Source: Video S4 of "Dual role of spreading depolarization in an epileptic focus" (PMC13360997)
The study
In urethane-anaesthetised, head-fixed Wistar rats (3 to 8 weeks), the authors make an epileptic focus in parietal cortex by local injection of 4-aminopyridine plus gabazine. They evoke spreading depolarizations (SDs) by placing high-potassium solution on distant visual cortex, and study how SDs and epileptic activity interact.

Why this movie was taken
It compares an SD labelled extrinsic with one labelled endogenous. Top left: infrared intrinsic optical signal (IOS) of the cortex in false colour (no colour key shown; camera 1 frame/s); circles mark the focus border, the focal and distal silicon probes and ECoG electrode #56; bar 1 mm. Top right: DC field potentials through the cortical depth at both probes. Bottom: population spike (PS) frequency, mean ECoG field potential (above 0.1 Hz) and DC potential at electrode #56, on short (bar 5 s) and long (bar 20 s) time scales. PSs are epileptic discharges; SDs appear as slow negative DC shifts (positive is up). A red vertical line on the right-hand traces moves with playback.

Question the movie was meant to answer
Where does each SD appear and how does it spread, and what does epileptic activity do around each one?

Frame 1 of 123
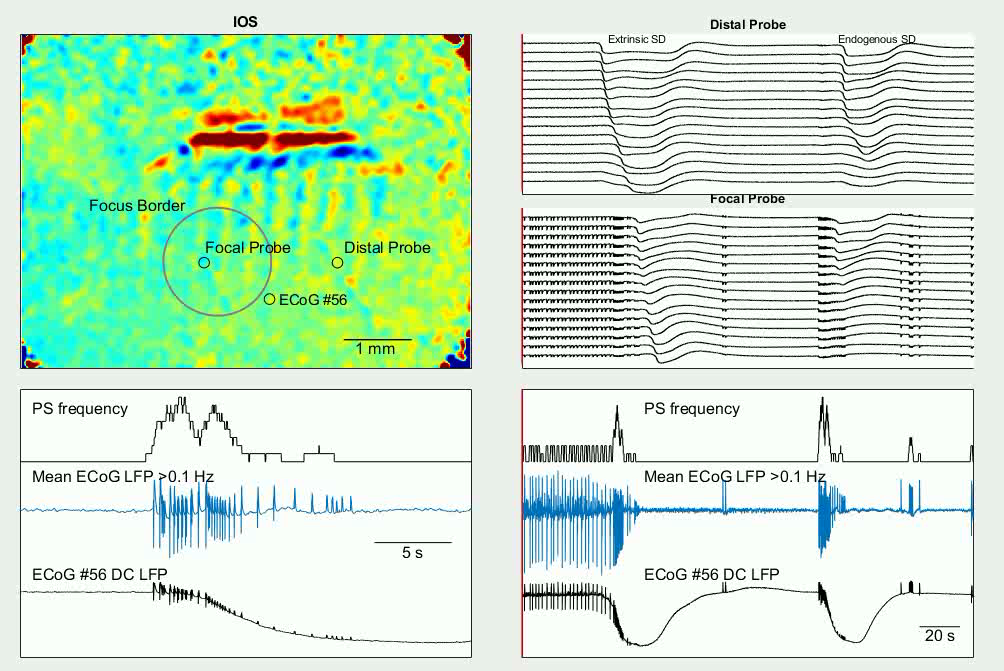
The rat's parietal cortex is in an interictal-like state: the focus discharges repeatedly, but no SD is under way. Inside the focus, 4-aminopyridine blocks voltage-gated potassium channels, prolonging action potentials and boosting transmitter release, while gabazine blocks the GABA-A inhibition that normally restrains recurrent excitation. Pyramidal cells can therefore fire together as population spikes. With the playback line at the start, these recur every few seconds at the focal probe and at electrode #56 on the focus border. The distal probe is nearly flat, so the surrounding cortex is not visibly joining in at this scale.

Neurons and glia still hold their ion gradients, since DC potentials sit at baseline through the depth at both probes. The IOS agrees, with no coherent front near the focus; the strong bands beyond it are probably a fixed structure or motion, not an SD.

In an SD, neurons and glia depolarise almost completely as potassium and glutamate rise outside them, and the wave typically creeps at millimetres per minute. Cell swelling and blood-flow changes alter reflected light, so the IOS can map it. The comparison will test whether each SD invades the focus from outside or arises there, and how discharges change around it.

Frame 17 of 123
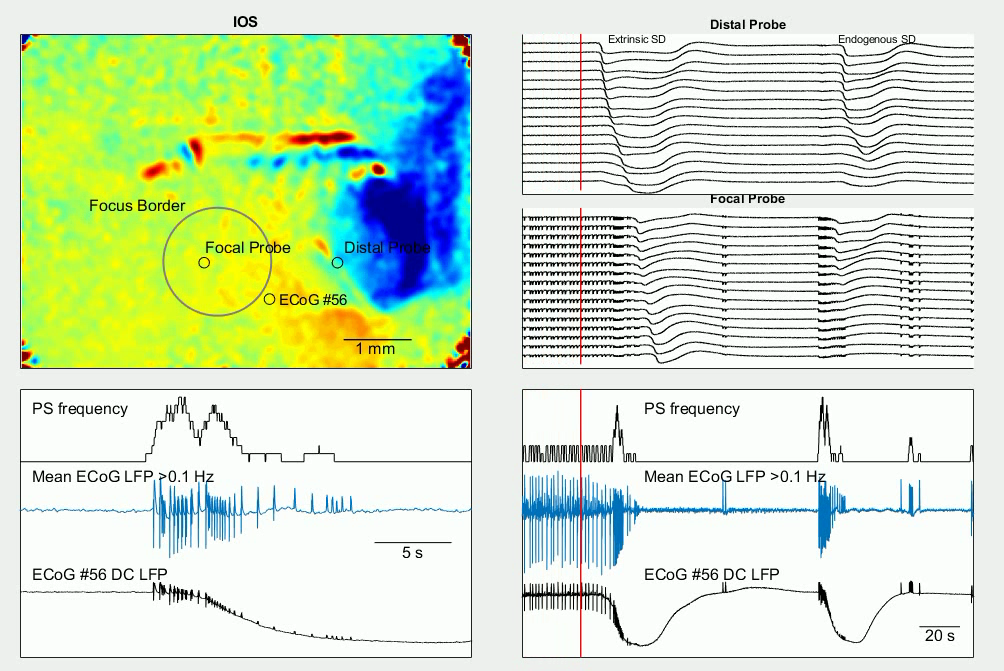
An SD has entered the imaged cortex from beyond the distal probe and is advancing toward the focus, so it did not start there. The IOS change first appears at the margin of the field on the distal probe's side, then deepens and spreads inward at several millimetres per minute. That pace fits potassium and glutamate diffusing from depolarised cells and recruiting their neighbours. The route fits the distant high-potassium trigger, though its site is not visible here. The signal behind the edge probably combines cell swelling with altered blood volume.

The pale leading edge now touches the distal probe, yet its DC potentials stay at baseline for roughly another 10 s. The optical edge may include early vascular or scattering changes, or smoothing, rather than marking full depolarisation. A weak opposite-signed shift rises over the whole field ahead; the map stays balanced around its own mean, so this need not be a response of the tissue.

The focus keeps discharging at its earlier rate, with DC flat at the focal probe and electrode #56, so the approaching SD has not yet visibly altered its excitability.

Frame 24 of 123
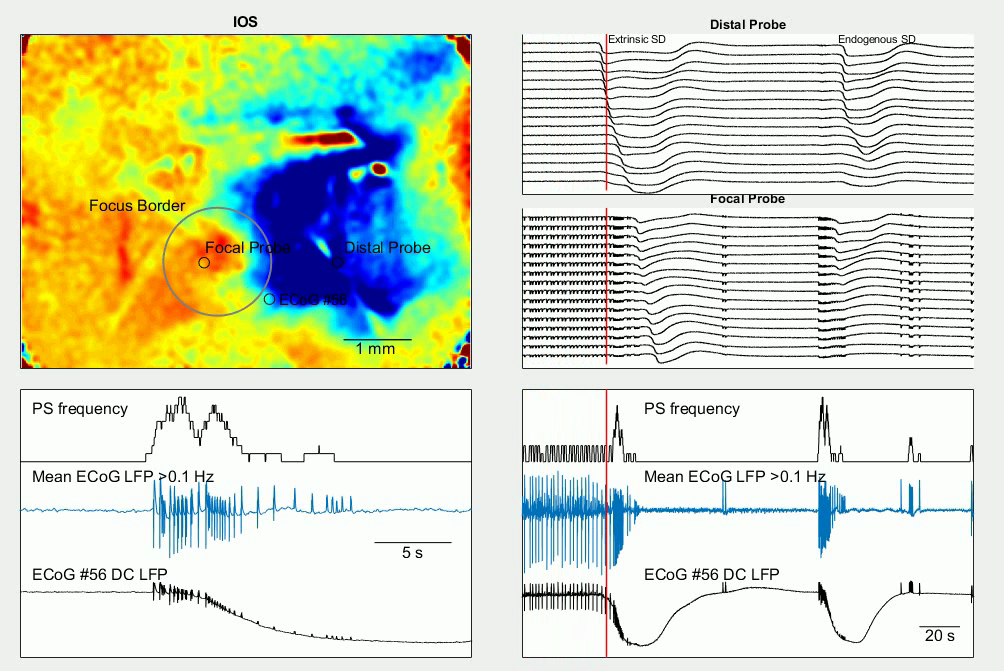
The extrinsic SD has engulfed cortex at the distal probe and reached the edge of the focus. Its front covered about 1.2-1.5 mm in about 13 s, roughly 6-7 mm/min. At the distal probe the negative DC shift has begun in the upper traces but not the lower ones, so if the traces run from surface to depth, superficial cells are depolarising first. In rat visual and barrel cortex, potassium-evoked SDs likewise start in supragranular layers and descend (PMC5742611). Apical dendrites pack densely there and may favour SD ignition.

The optical edge now overlaps electrode #56 and curves along the near side of the focus. DC at #56 is only starting to sag and the focal probe is still at baseline, so the focal core has not depolarised. Discharges continue near their earlier rate, with the dense burst just ahead of the playback line.

The opposite-signed IOS change ahead has strengthened even in far cortex, as expected if the map is balanced around its mean. Only its excess inside the focus is likely to be local, perhaps vascular. At the field margin where the SD entered, the signal has begun to reverse, suggesting recovery or a change in blood volume behind the wave.

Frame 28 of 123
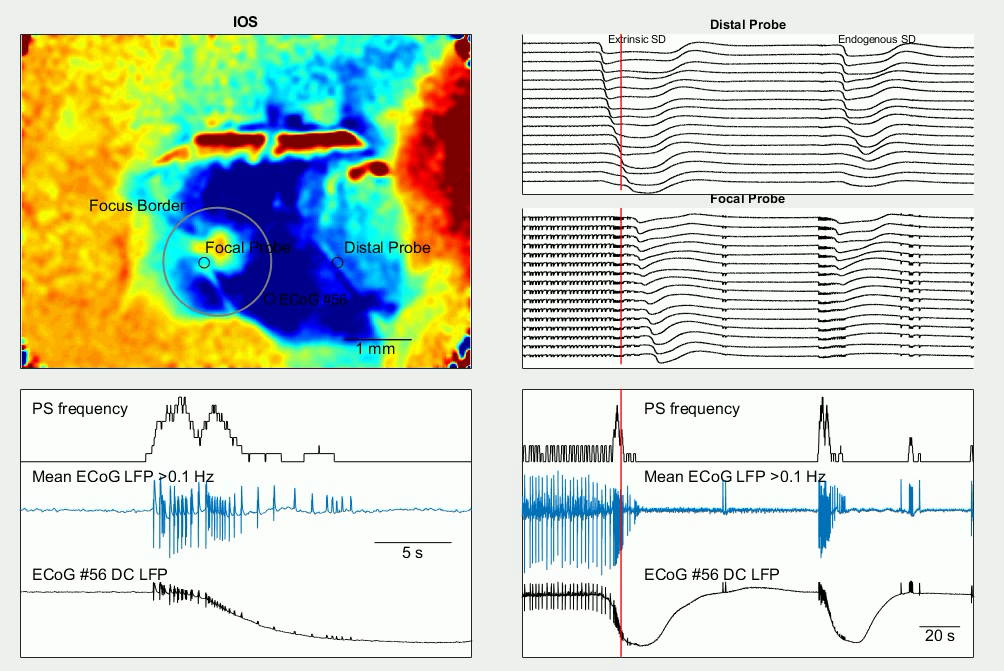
The extrinsic SD is invading the focus from its border, and the focus has answered with a burst of discharges. PS frequency climbs to a sharp peak and is already falling by the end of these roughly 7 s, while DC at electrode #56 drops most of the way to its trough. Potassium and glutamate reaching cells near the front probably bring hyperexcitable pyramidal cells closer to threshold before stronger depolarisation inactivates their sodium channels.

The focal core has not yet depolarised: DC at the focal probe is still near baseline although its discharges have become dense. This order supports the incoming SD driving the acceleration, rather than a burst in the focus starting this SD.

The IOS front sweeps past one side of the focus and enters its other side, leaving a shrinking patch beside the focal probe. Local vascular signals could mask the front there. At the distal probe, the negative shift has reached most of the lower traces. The reversed signal at the entry margin has broadened inward, fitting a later optical or blood-volume phase behind the wave.

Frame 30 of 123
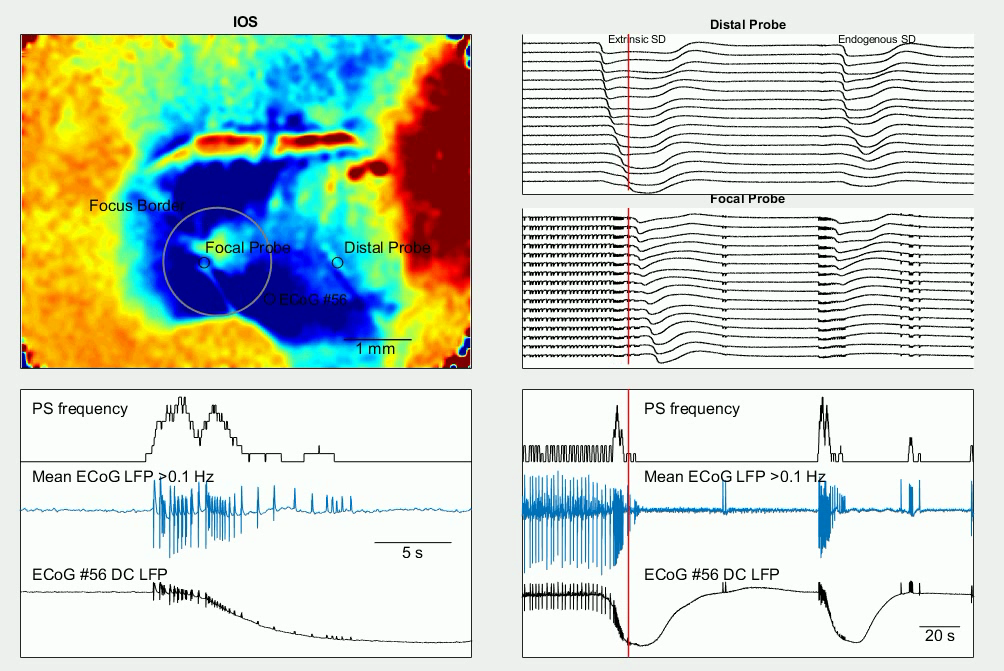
The extrinsic SD has swept around most of the focus within about 4 s, and discharging has largely collapsed behind the burst. DC at electrode #56 is nearing its trough, while PS frequency has dropped to a few isolated events and ECoG spikes have shrunk. Pyramidal cells there have probably depolarised so far that their sodium channels stay inactivated, so even this disinhibited network cannot keep synchronising.

The IOS change now surrounds the focal probe and extends past the far focus border, leaving only a smaller pale patch in the core. Dense discharges at the focal probe have stopped, yet its superficial traces are only on the verge of their negative shift. As at the distal probe, the optical change precedes local DC depolarisation. The early silence could reflect lost drive from already depolarised border tissue.

Behind the front, the deepest distal traces are still joining the SD while the surface IOS there is already fading. Fading therefore need not mean repolarisation; blood volume may contribute.

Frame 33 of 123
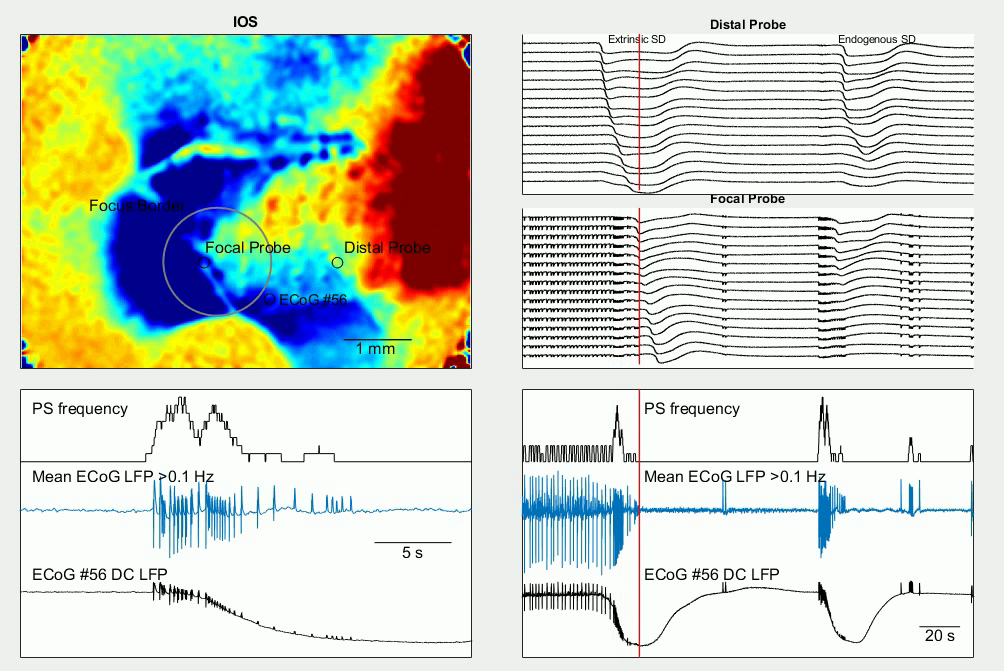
The extrinsic SD has now reached the focal core and is moving down through it, while cortex at the focus border sits at its deepest depolarisation. Over these roughly 5 s, the superficial focal-probe traces start their negative shift while the deeper ones remain near baseline, the same order as at the distal probe. DC at electrode #56 is at its trough, the last small discharges have died out and PS frequency is zero. Depolarisation block probably now holds the border neurons silent, but deep focal cells quieted before their own DC shift, which favours lost synaptic drive there.

The main IOS change has shifted to the far half of the focus and beyond, continuing the outside-in sweep. It is fading near #56 and reversing around the distal probe, although DC at both remains strongly negative, so the fading is not repolarisation. Changing blood volume is more likely. The elongated bands flip sign together along their whole length, although the SD reaches their two ends seconds apart, so a shifting fixed structure still explains them better than an SD response.

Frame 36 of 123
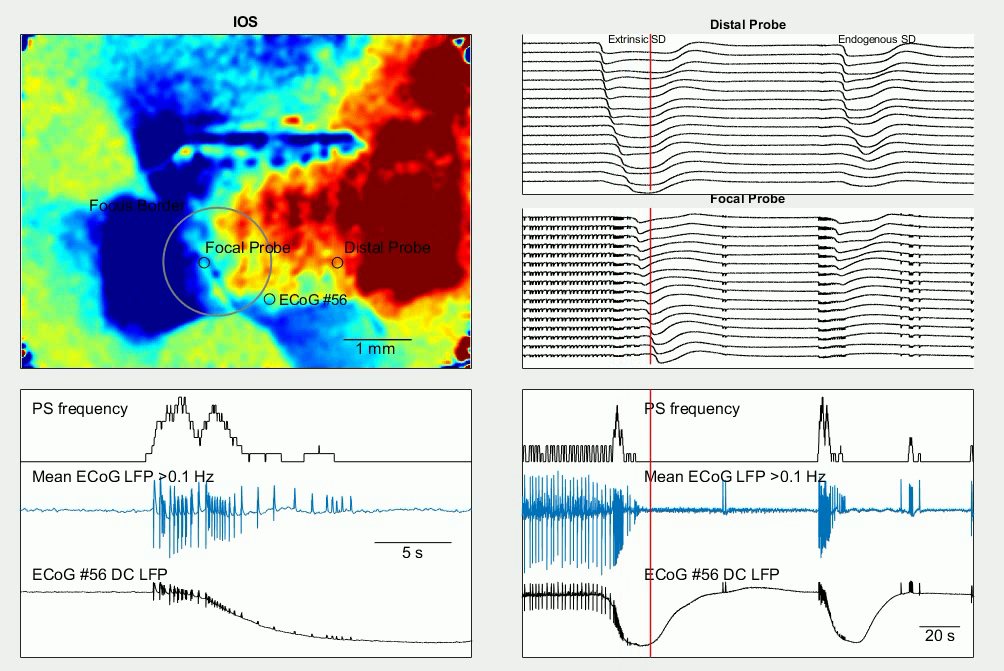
The extrinsic SD is now deep in the focal core while cortex at the focus border is just starting to recover. Over about 5 s, focal-probe depolarisation moves into the deeper traces, leaving only the lowest still to make their main drop. The uppermost traces have already turned back toward baseline, perhaps as Na⁺/K⁺-ATPase and glial uptake clear potassium, although return current from the deeper sink could also lift them.

DC at electrode #56 has passed its trough and is barely rising. No discharges have returned, so the local network is still too depolarised, or too depleted, to synchronise.

The reversed IOS phase sweeps over the distal probe into the near half of the focus, repeating the SD's route. The main change persists beyond the focal probe, where its outer edge has slowed to roughly 3 mm/min, about half its earlier pace, so the cortex beyond the far border may be harder to recruit.

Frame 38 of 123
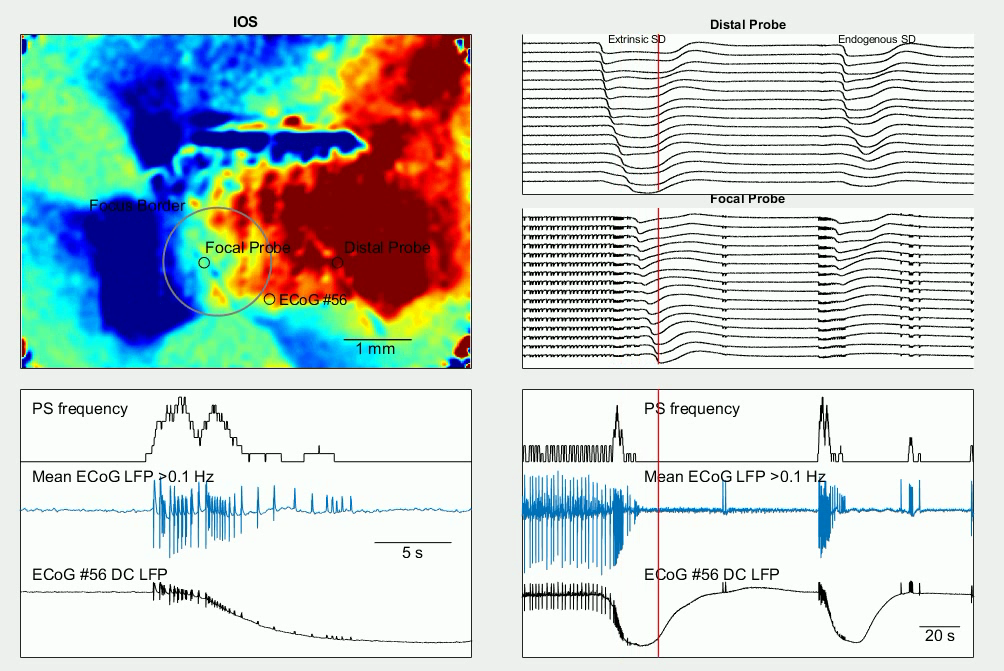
The extrinsic SD is completing its descent through the focal core as cortex at the focus border begins to repolarise in earnest. Over about 4 s, the lowest focal-probe trace makes its main drop while the upper ones climb back, so surface and deep cells in one column are in opposite phases. DC at electrode #56 now rises visibly, probably as Na⁺/K⁺-ATPase restores ion gradients, but it remains well below baseline. PS frequency stays at zero, so this early repolarisation has not yet allowed the network to synchronise.

The main IOS change withdraws from around the focal probe although deep cells there are still depolarising, suggesting that the optical signal mainly reports superficial tissue or blood volume. Its trailing edge follows the SD's route at roughly the original front's pace, while the far edge advances only slightly. The reversed phase strengthens across a broad area around the distal probe, perhaps a delayed vascular response rather than another travelling front.

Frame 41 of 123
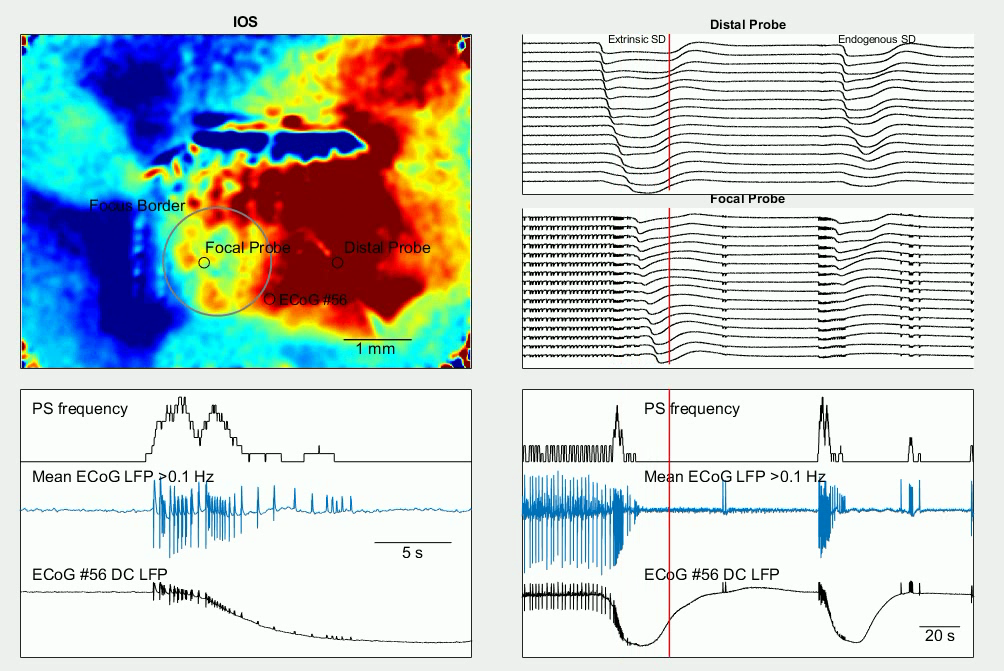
The cortex is now repolarising through nearly the full depth of the focus as the extrinsic SD ends. Over about 5 s, even the lowest focal-probe trace passes its trough and turns upward, while DC at electrode #56 recovers a little over 40% of its fall. Ion pumping and glial clearance are probably restoring the gradients, but no discharges return. Neurons at the border may still be too depolarised to fire in synchrony, or their transmitter release may be depressed.

The reversed IOS phase now reaches #56 and the near focus border, and the main change retreats further beyond the far border. At the margin where the SD entered, the reversed phase is itself fading. This supports a sequence that follows the SD's path, probably a delayed blood-volume response rather than a second SD, since both probes are recovering. The focal core shows only a weak, patchy reversal; its vessels may respond differently after sustained discharging, or simply later.

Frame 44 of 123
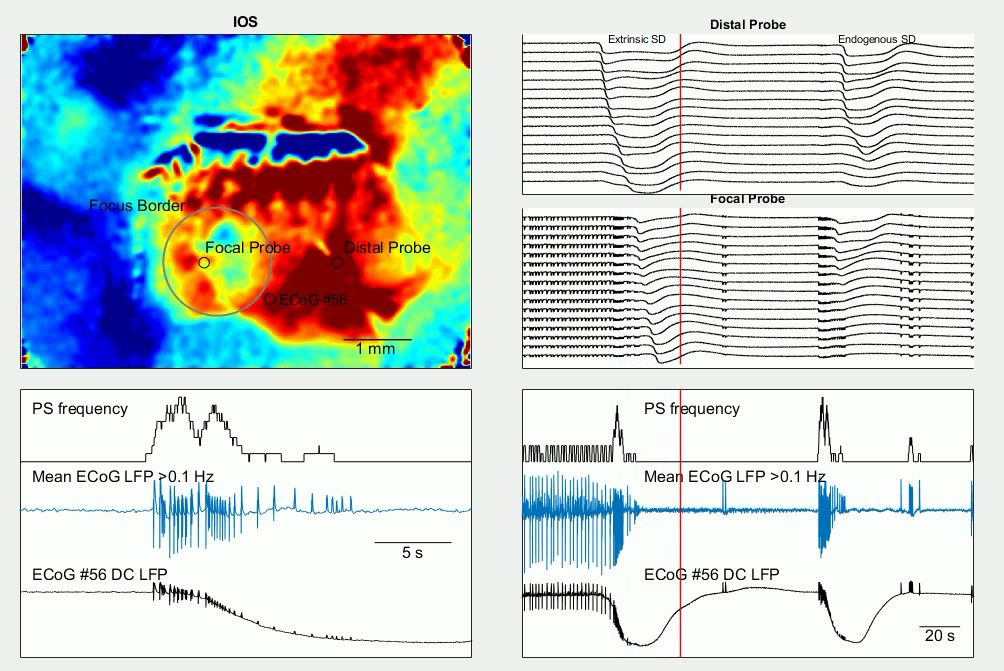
Neurons and glia around the focus are still restoring their ion gradients after the extrinsic SD, but more slowly. Over about 5 s, DC at electrode #56 climbs to roughly 70% recovery and its slope begins to flatten. Pumps may slow as their excess of intracellular sodium and extracellular potassium falls. Repolarisation continues through the depth at both probes, with upper traces ahead of lower ones.

The focus remains silent even though DC has largely recovered, which makes sustained depolarisation block a weaker explanation for the silence. Depressed transmitter release or lingering metabolic changes, such as adenosine build-up, could keep the disinhibited network from synchronising, though neither is measured here.

The reversed IOS phase is fading between the focus and the distal probe while strengthening in patches beside the focal probe, and the main change weakens beyond the far border. This supports a delayed response in part of the focus, as I suggested. A central patch still lags, perhaps because local blood flow or tissue scattering was altered by the injection or prolonged discharging.

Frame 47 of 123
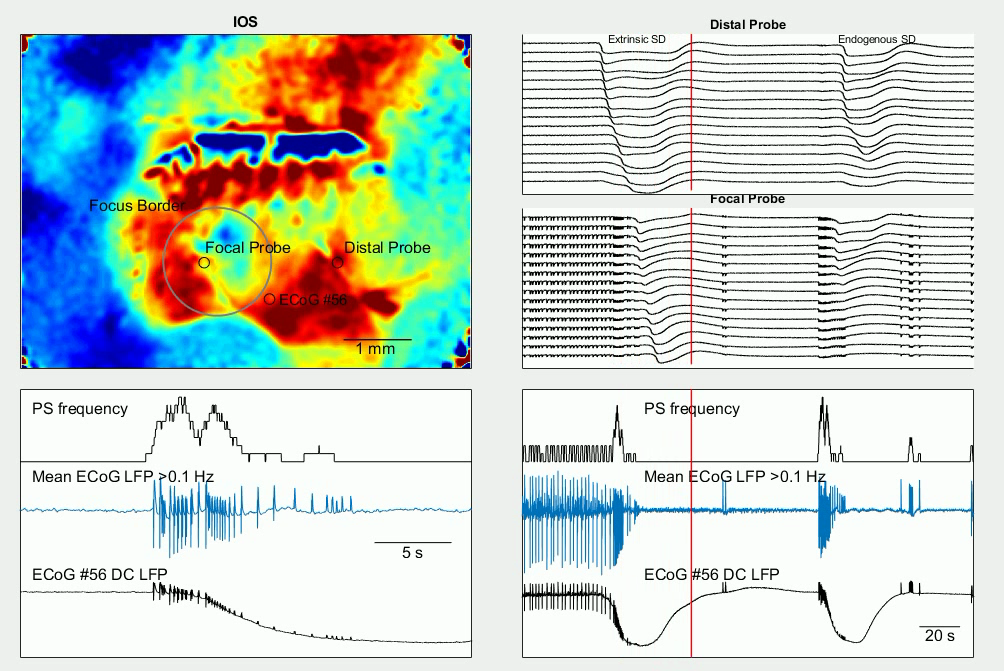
The focal cortex is in the late, slow part of its recovery from the extrinsic SD, with ion gradients nearly rebuilt but the epileptic network still silent. Over about 5 s, DC at electrode #56 climbs only from roughly 70% to just over 80% recovered. The uppermost traces at both probes are at or slightly above baseline, perhaps because electrogenic Na⁺/K⁺ pumping is still raised, while deeper traces are still catching up. PS frequency stays at zero, which continues to favour a depressed network over depolarisation block.

The reversed IOS phase now fills the far half of the focus and passes its far border, while fading between the focus and the distal probe, so this presumed vascular response is still following the SD's route. It has skirted the central patch, which also stayed pale as the original front swept around it. That core does depolarise, since the focal probe at its edge recorded the SD, so its weak signal reflects how its vessels or tissue optics respond to this SD; whether that is a lasting change cannot be told from one wave.

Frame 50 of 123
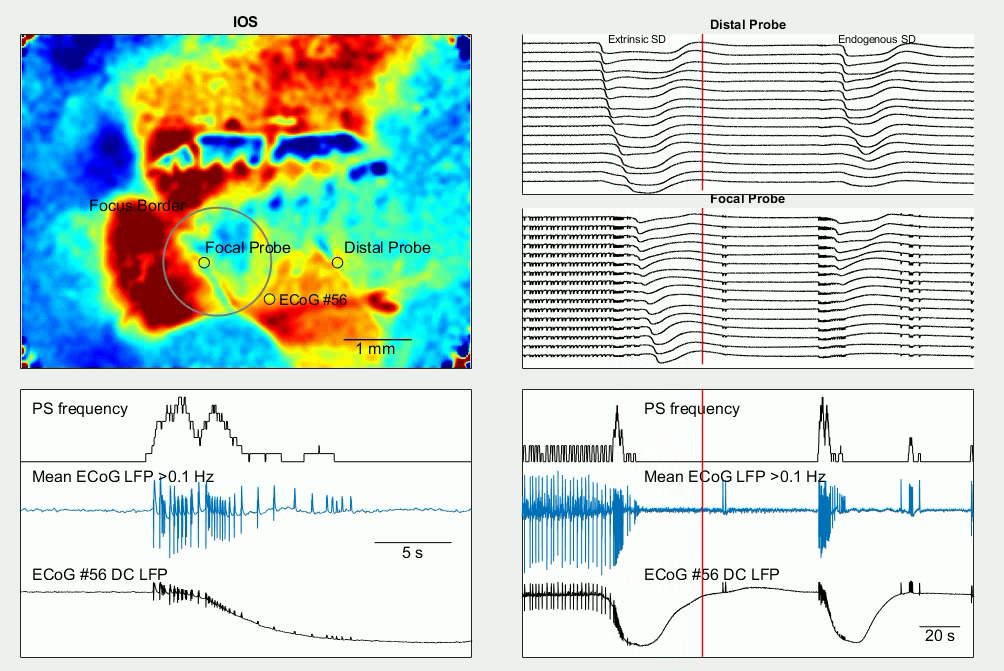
Neurons and glia at the focus border have almost finished rebuilding their ion gradients, yet the epileptic network still does not fire. Over about 5 s, DC at electrode #56 flattens to within roughly 7% of baseline. Even the deep focal-probe traces have caught up, and many traces there sit slightly above baseline, as expected if electrogenic Na⁺/K⁺ pumping outlasts the depolarisation. With PS frequency still zero, depolarisation block can hardly explain the silence here. Depressed transmitter release, adenosine or pump-driven hyperpolarisation are better candidates, but none is measured.

The reversed IOS phase has moved on along the SD's route, concentrating into a strong crescent across the far part of the focus and beyond its border while fading around #56 and the distal probe. No new DC shift accompanies it, which further supports a delayed blood-volume response. The central patch has not joined the crescent. It carries a weak shift of the front's sign instead, no larger than that in distant cortex, so much of it may come from how the map is balanced around its mean.

